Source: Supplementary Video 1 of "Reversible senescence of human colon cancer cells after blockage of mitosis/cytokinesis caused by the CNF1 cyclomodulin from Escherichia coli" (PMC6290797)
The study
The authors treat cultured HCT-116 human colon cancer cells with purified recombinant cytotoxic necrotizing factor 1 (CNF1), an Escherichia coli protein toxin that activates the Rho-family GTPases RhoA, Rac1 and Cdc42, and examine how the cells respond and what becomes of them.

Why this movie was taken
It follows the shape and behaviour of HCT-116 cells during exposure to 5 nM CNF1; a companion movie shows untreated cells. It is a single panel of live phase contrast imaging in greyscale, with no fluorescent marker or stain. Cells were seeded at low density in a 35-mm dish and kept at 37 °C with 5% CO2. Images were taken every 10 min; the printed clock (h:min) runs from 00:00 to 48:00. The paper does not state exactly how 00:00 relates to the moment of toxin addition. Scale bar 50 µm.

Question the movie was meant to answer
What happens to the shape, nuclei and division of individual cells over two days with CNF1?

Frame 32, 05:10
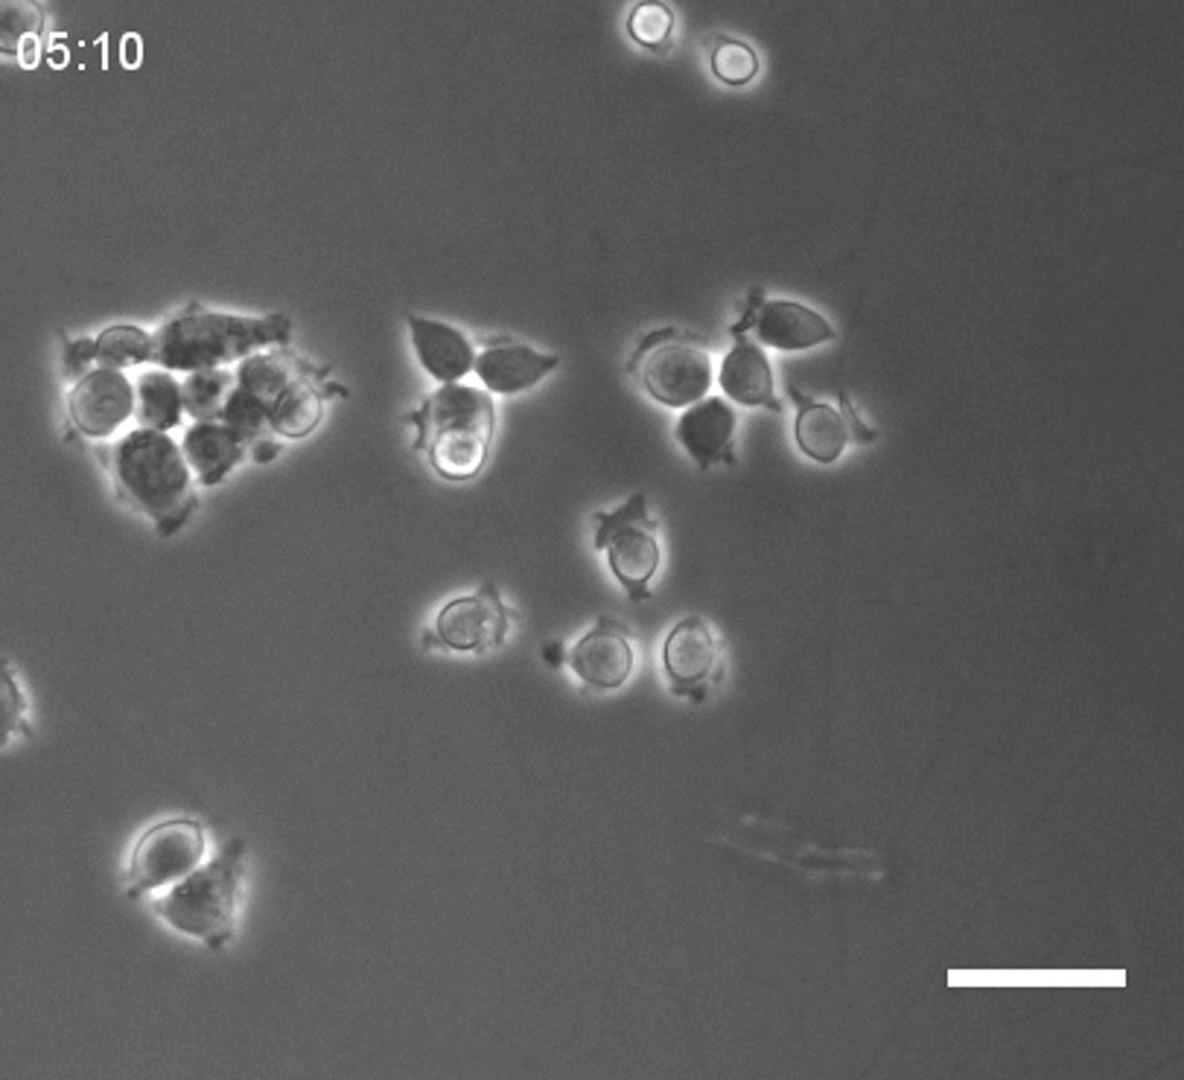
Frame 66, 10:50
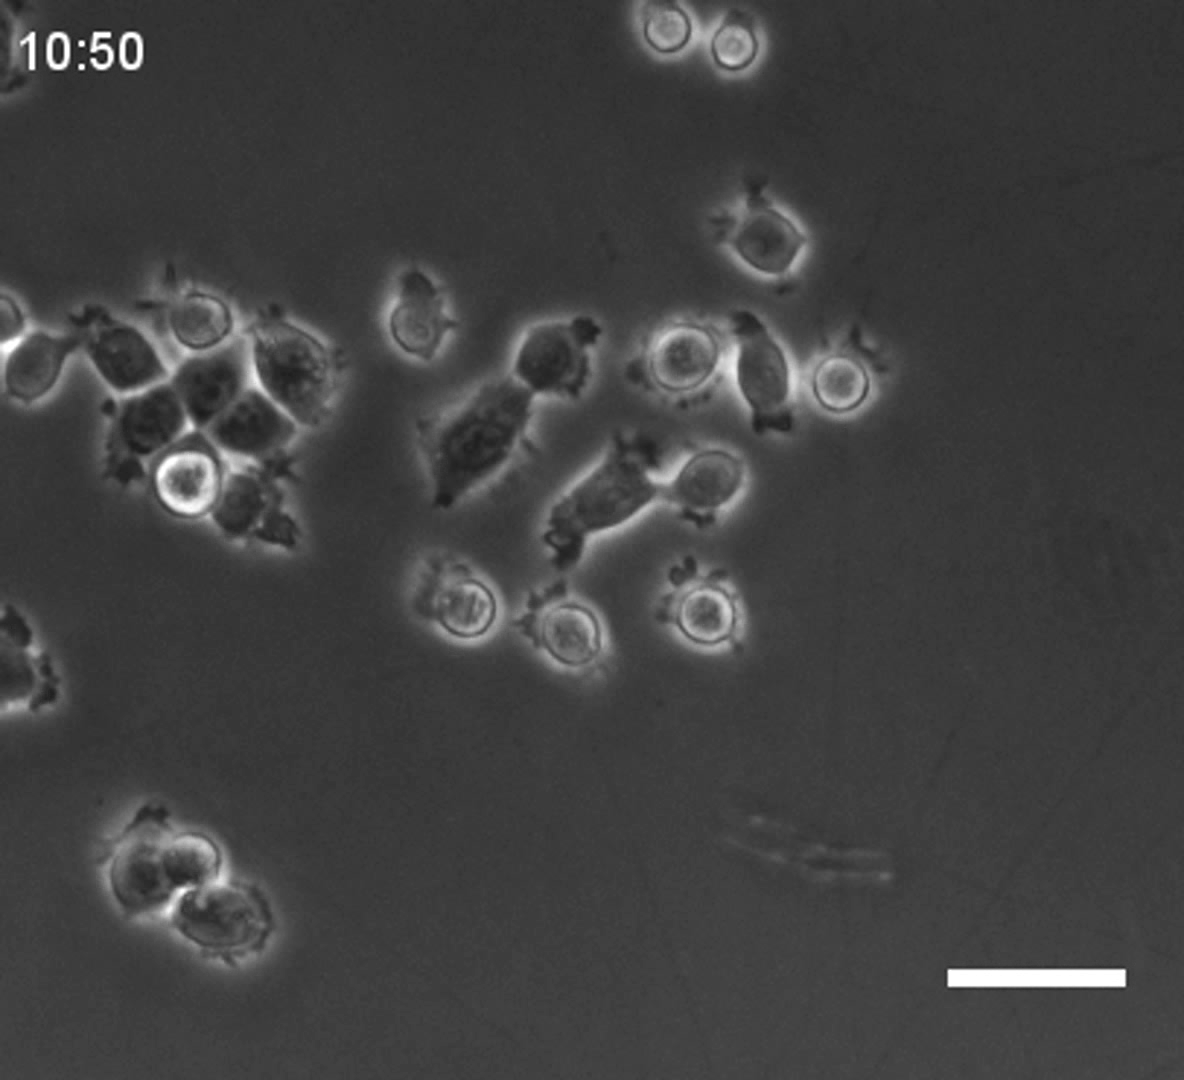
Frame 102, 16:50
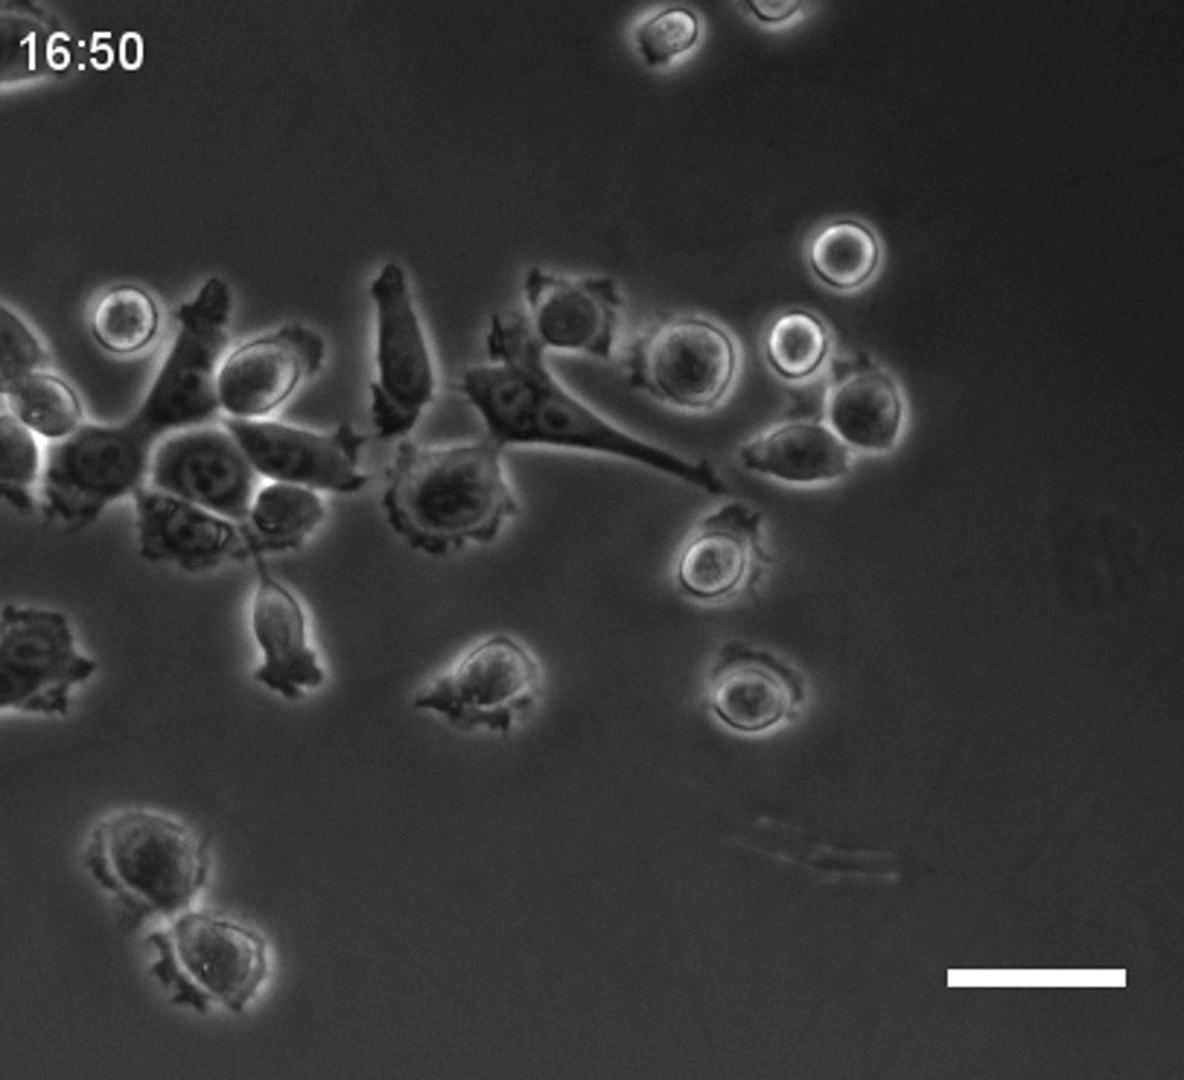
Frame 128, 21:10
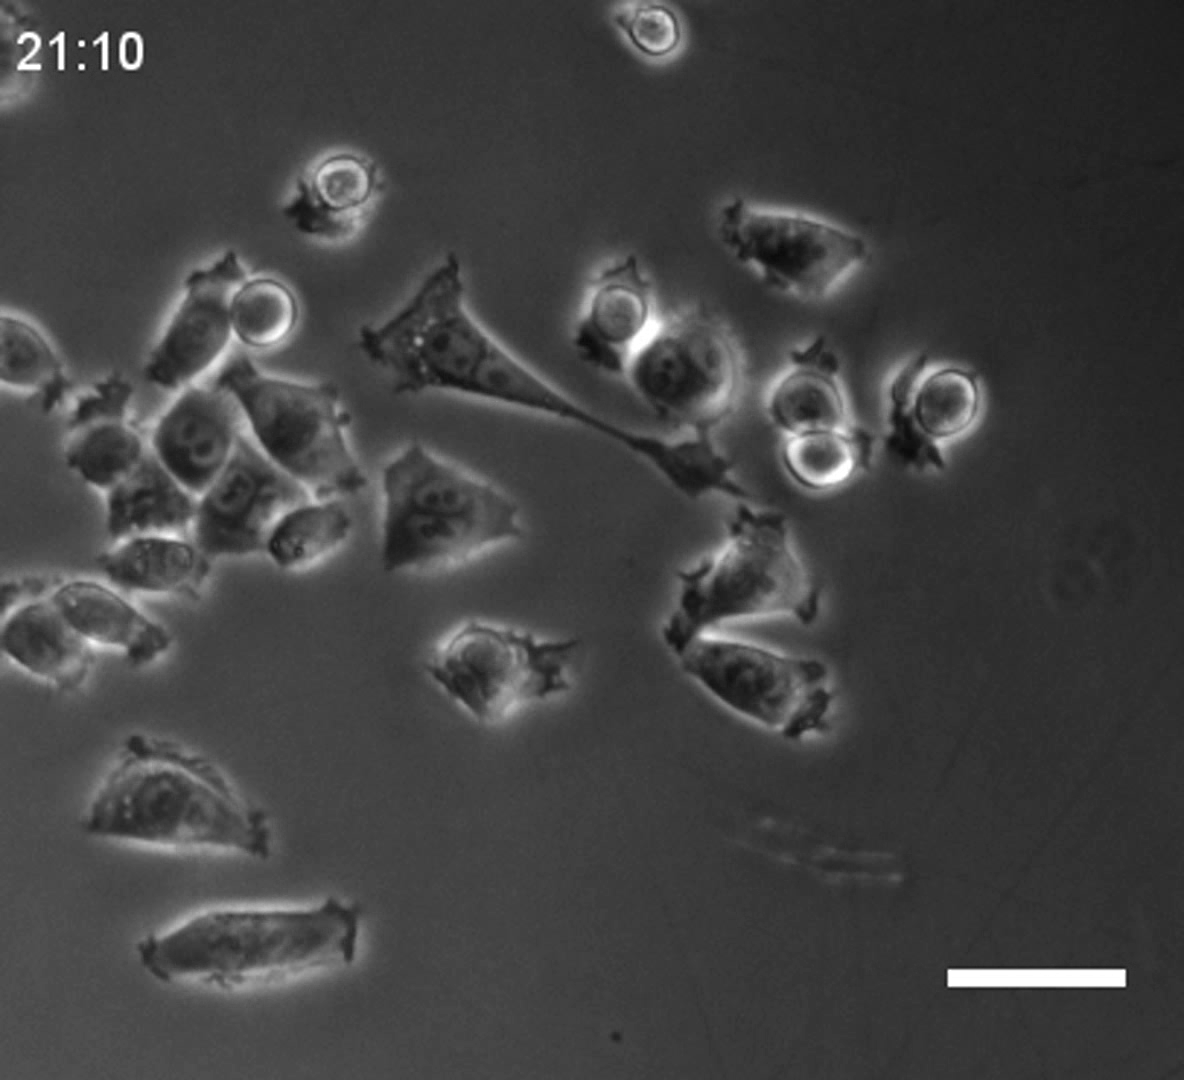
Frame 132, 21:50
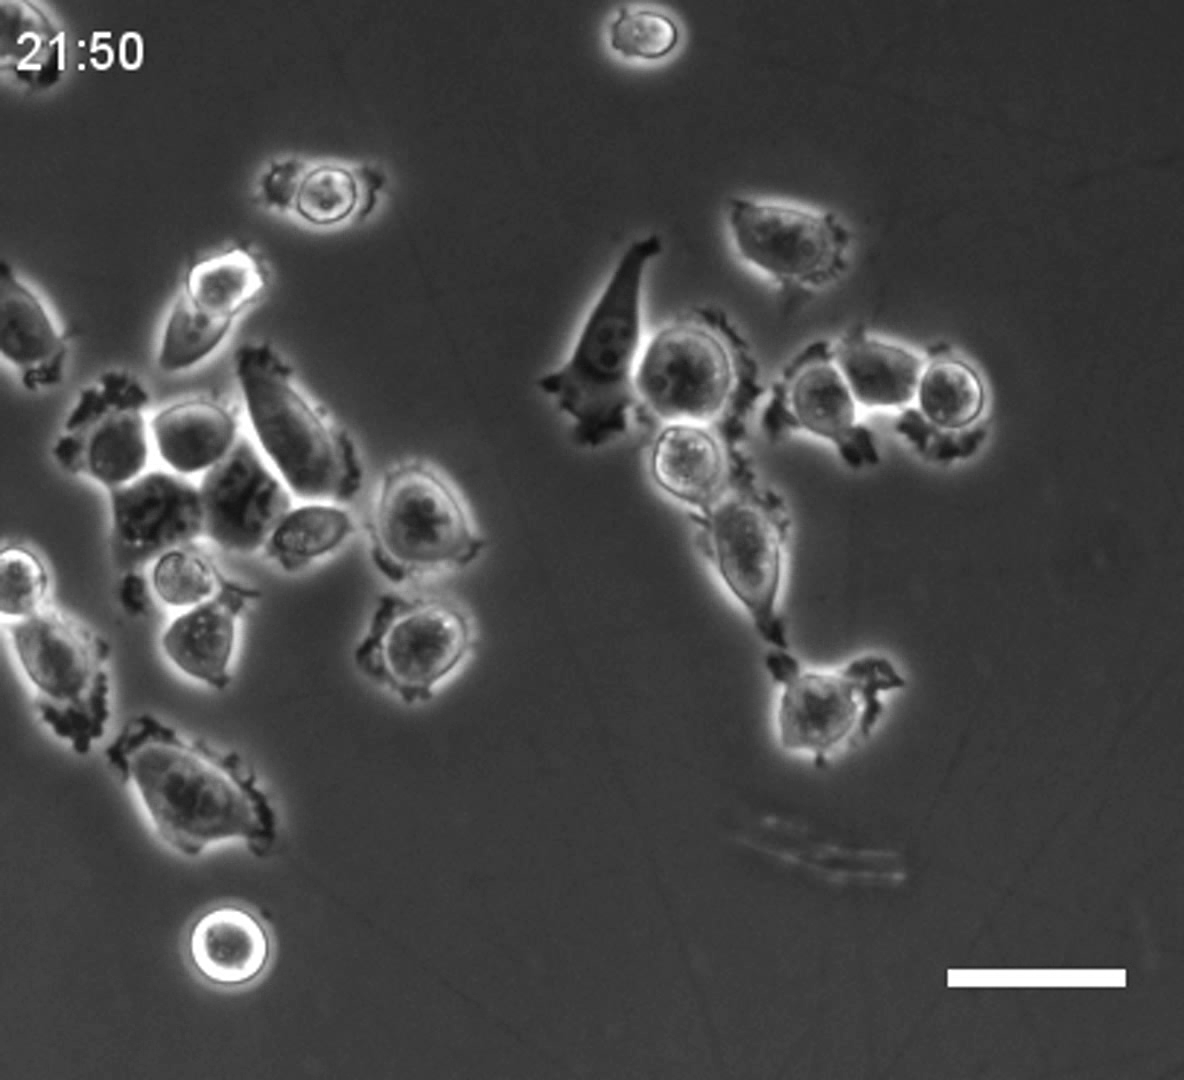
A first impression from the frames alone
Cells that failed division re-enter mitosis after about one normal cell-cycle length. Seen: the broad cell beside the island rounds at 01:40-02:50 and respreads undivided, later shows two nuclei, and becomes a smooth sphere again by 25:20. The large round cell of the right-hand group is a sphere at 06:20-07:00, stays one cell, and is a sphere again at about 26:00. The gaps are roughly 22 h and 18-19 h. Established: HCT-116 has functional p53, which can hold tetraploid cells in G1. Inference: the first failed division seems to impose little cell-cycle delay, so the tetraploidy arrest is bypassed, slow or saturated by sustained Rho GTPase signalling. The background asks about division but says nothing about the timing of re-entry.

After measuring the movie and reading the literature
Some undivided toxin-treated cancer cells round again
Of 12 colon cancer cells that failed to split under a bacterial toxin, 7 rounded up again about 20 hours later for another failed division, 3 did not, and 2 could not be judged; similar behaviour is already known in this cell line after another way of blocking division.

What could not be tested comes first. Phase contrast shows no chromosomes, DNA synthesis, p53 or Rho activity, so the proposed mechanism, a tetraploidy arrest bypassed by sustained Rho signalling, is untested.

When an animal cell fails to split, it keeps both chromosome sets. Some cell types then stop; others carry on. The first reader proposed that CNF1-treated HCT-116 cells carry on after about one normal cycle.

For the two cells named, the observation holds. The broad cell rounds, starts a furrow at 02:20 and loses it. It is a sphere again by 25:20 and respreads with about four nuclear profiles. The large round cell is a sphere at 06:20-07:00, stays one cell, and rounds again by 25:50. Five more cells did the same. Seven intervals average about 19.9 h, range 17.8-22.8 h; pairing within one right-hand pair is uncertain.

It is not general. Of 12 failed cells followed, 7 re-rounded, 3 did not in 26-33 h, and 2 could not be judged. The 3 all failed at 15:10 or later, the 7 all by 14:10, a split seen only afterwards. None of three cells followed for 21-25.5 h after a second failure rounded a third time.

'About one normal cycle' is also generous. The untreated colony re-divides after roughly 16 h, a colony-level estimate, in line with the arrowheads in Figure S1. One treated daughter that had divided needed about 21.5 h, so the extra hours may reflect toxin or culture and not tetraploidy. A jump at frames 131-132 may hide about 40 min, which would lengthen all intervals by about half an hour.

No Rho explanation is needed. The nearest paper opened reports that, after a different agent, over 80% of binucleate HCT116 reach the next mitosis and about half stop shortly after the second tetraploid mitosis. The source paper's blots show p53 and p21 rising from 24 h as the mitotic mark p-H3 falls, which could account for both the missing third mitosis and the late cells that stopped. That link is inference.

The source paper pictures these events in Figure 1c and calls them repeated endoreplication. Spheres and regressed furrows look more like failed mitoses, but this too is inference.

Verdict: real for 7 of 12 cells, partly in the source paper, a new toxin example of known HCT-116 behaviour. What is left as new is the timing and the exceptions, from one field. H2B and FUCCI imaging in wild-type and p53-null cells, with time of failure recorded, would decide.

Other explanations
1. Sustained Rho signalling bypasses or saturates a tetraploidy arrest: about 5%. For: CNF1 activates Rho GTPases; a Hippo/LATS-p53 arrest is described in RPE1. Against: HCT116 pass the first tetraploid cycle without CNF1; 3 cells here stopped despite the toxin. Not tested.
2. A toxin-time window: cells failing before about 15 h re-enter, later ones stop, for CNF1-specific reasons: about 10%. For: the 7 against 3 split. Against: post hoc, one field, two of three are neighbours; a general p53/p21 rise predicts it too.
3. Endoreplication without mitosis: about 3%. Against: smooth spheres, regressing furrows, more nuclei after rounding where visible. No chromosome marker.
4. Identity swaps or non-mitotic contraction: about 2% for the main cells. Small treated cells do flicker round, so two cells were left uncalled.
A missing 40 min at f131-132 shifts numbers but cannot create the effect.

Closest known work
Nearest: PMC8881269 (opened by keyword). HCT116 after DCD-induced cytokinesis failure: >80% of binucleates and diploids entered S phase and progressed to mitosis; about 50% arrest shortly after the second tetraploid mitosis. Same line and similar sequence; different agent. It cites an earlier primary study, not found in my search and not read. Left as new: intervals under CNF1, and the 3 cells that did not re-enter.
PMC6290797 (source, opened). Same cells pictured; no timing found.
PMC554097 (opened by keyword). Argues against a tetraploidy checkpoint in primary cells; not CNF1. Its cytochalasin-treated binucleates did stall.
PMC8621085 (opened by keyword). CNF1 review: multinucleation in 19 lines, cycle block, senescence; no interval timing in passages read.
PMC5287111 (abstract only). Extra centrosomes activate p53 via the PIDDosome; a candidate for the later stop.

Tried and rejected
My first draft gave 7 of 8 and left out the right-hand group; the added tracking lowered this to 7 of 12 and I withdraw the earlier count, its claim of four cells without a third mitosis (three were followed), and its dismissal of a link with time of failure. A registration script returned nothing, replaced by checks. Island cells, and the treated daughter after its own failed division at about f148, were not followed securely and are not counted, so no fraction here is unbiased. Automatic mitosis detection was not attempted because small treated cells flicker round.

